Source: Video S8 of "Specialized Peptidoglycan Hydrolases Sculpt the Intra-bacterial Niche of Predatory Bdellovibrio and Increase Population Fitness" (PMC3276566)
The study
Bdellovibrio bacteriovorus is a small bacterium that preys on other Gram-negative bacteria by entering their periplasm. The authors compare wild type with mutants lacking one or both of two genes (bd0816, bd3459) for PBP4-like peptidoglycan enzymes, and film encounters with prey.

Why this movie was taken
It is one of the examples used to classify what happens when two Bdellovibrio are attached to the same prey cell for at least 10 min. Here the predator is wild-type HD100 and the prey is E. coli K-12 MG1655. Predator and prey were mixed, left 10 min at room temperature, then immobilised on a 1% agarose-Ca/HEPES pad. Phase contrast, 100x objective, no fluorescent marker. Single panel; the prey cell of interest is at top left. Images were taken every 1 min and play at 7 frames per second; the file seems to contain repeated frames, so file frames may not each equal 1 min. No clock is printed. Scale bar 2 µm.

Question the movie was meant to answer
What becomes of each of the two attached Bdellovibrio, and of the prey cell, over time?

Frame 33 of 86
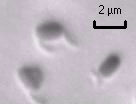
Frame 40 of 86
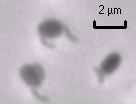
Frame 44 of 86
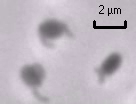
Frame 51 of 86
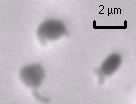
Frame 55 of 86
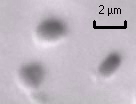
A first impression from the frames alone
Prey rounds first, then both predators start entering within a minute or two: prey wall state as a possible shared gate. Seen: both predators hold full outside length for about 12 min, the prey shortens and deepens by frames 37-41 with both still outside, the far-pole predator advances at frame 44, and the curved one is clearly shortening by frames 49-53. Known from other work: the PBP4-like enzymes loosen and round the prey, and rounding is held to discourage a second entry. Inference: two predators with independent pore-making clocks need not start so close together after a long wait. A whole-cell change in the prey (softened wall, changed turgor or envelope slack) might release both at once, so that rounding would briefly permit entry before it excludes. Chance synchrony, because both predators were mixed with prey at the same time, is the main alternative.

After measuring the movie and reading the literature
Prey rounds up, then two predators enter together
In one filmed prey bacterium the cell rounds up and a minute or two later both attached predators slip inside almost together, but chance timing could explain this and other movies show rounding and joint entry occurring separately.

Bdellovibrio attaches to a prey cell, waits some twenty minutes, then squeezes through the wall while the prey turns from rod to ball. Video S8 shows two wild-type predators on one E. coli. The first reader saw the prey round first and both predators start in soon after, and proposed that a change in the whole prey lets both in.

The test this idea needs, start-to-start gaps in many pairs with known contact times, cannot be run on these movies. What follows is one event, three other two-predator movies and the paper's published counts.

The sequence is real in this one prey. The 86 frames hold 25 images one minute apart. Prey length-to-width ratio is 1.84-2.03 in images 0-6 and 1.40 at image 12, with both predators still outside. The right predator shortens from 1.09 to 0.73 um between images 12 and 13, the left from 1.03 to 0.61 um between 13 and 14. The gap is about one minute, two at most. Both are inside by image 17.

The gate is not supported. In 2 of 2 other wild-type pairs, rounding was not followed by joint entry: in S9 the second predator starts about three minutes after the first although the prey was already nearly circular; in S7 the second is still outside at the end. In 1 of 1 mutant movie opened, S11, both predators enter nearly together with no rounding. That shows joint entry can occur without rounding in the mutant, not that rounding has no role in wild type.

Chance is a sufficient account of the gap. Attachment times are narrow (SD 3.7 min from my reading of Fig. S2); independent pairs would start within one minute in 12-15% of cases and within two in 23-29%. The paper scores 16.7% of 42 wild-type pairs as synchronous.

Some numbers go against plain independence. The double mutant's 34.1% fits a two-minute window but not a one-minute one, and the paper states no window. Only 26.2% of wild-type pairs both enter, though 48-58% should start within one invasion time, so second predators are often excluded early. A brief permissive period before exclusion remains possible.

The paper already reports the facts: rounding 2.3 min before entry (Fig. 3) and synchronous double entry (Fig. 4). It argues that softening hinders the second predator; PMC4686830 calls rounding an occupancy signal. Nothing new is established. One small lead remains: rounding was almost complete at first entry in the two prey entered by both wild-type predators, less so in S1 and S7. The cause is untested.

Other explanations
1. Rounding or wall softening briefly opens a gate to both predators: about 12%. For: rounding nearly complete before both entries in S8; joint entry then exclusion would fit the 26.2% figure above. Against: 2 of 2 other wild-type pairs do not follow it. In S9 prey is at length/width about 1.0-1.05 as the first predator goes in (images 8-9), but the second starts about 3 min later and takes about 6 min. In S7 the first is entering at about 1.9 and the second is still outside the rounded prey at the end, about 18 min later. S11 shows joint entry without rounding, but in a mutant, so it does not exclude a rounding gate in wild type.
2. A shared prey event other than rounding (turgor loss, death): about 12%. Not testable in phase contrast; survives S11. Against: most second wild-type predators fail.
3. First entry helps the second: about 5%. For: left follows right by about 1 min. Against: 73.8% of wild-type pairs give single entry.
4. Focus or repeated-frame artefact: about 1%. Repeats removed; both predators remain absent in later focused images.

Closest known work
PMC3276566 (source, opened) is nearest: same event, same rounding-then-entry order, counts of synchronous entry. Differs: no chance comparison or shared gate in the passages read; it argues that softening discourages a second entry.
PMC4686830 (opened, passages): calls rounding an 'occupancy signal' that prevents multiple entry. Differs: no timing of two predators on one prey in the passages read.
PMC11003981 (opened, passages; abstract): a Bd0875 mutant forms round dead prey, 10% without a predator inside, so rounding and entry can be separated. Differs: not about paired entry.
PMC10225642 (review; opened, passages): nothing on paired entry in the passages returned.
PMC10127604 and PMC4876506: search abstracts only, not opened.
Left as new: nothing established; only the chance comparison and the small lead under novel case.

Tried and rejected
Automatic appendage detection: followed the right predator roughly (one wrong value, 1.51 at image 13) but not the left, because it picked up halo specks; replaced by fixed-line ridge lengths. The low ratio at image 7 was not taken as onset of rounding, because the left predator overlaps the core and the ratio is 1.86 at image 8. The argument that a long wait makes chance unlikely was tested against Fig. S2 and not upheld: attachment times are narrow (SD 3.7 min). The neighbouring prey at lower left (predator outside throughout, prey misshapen from the start) was not used as a counterexample because its history is unknown.

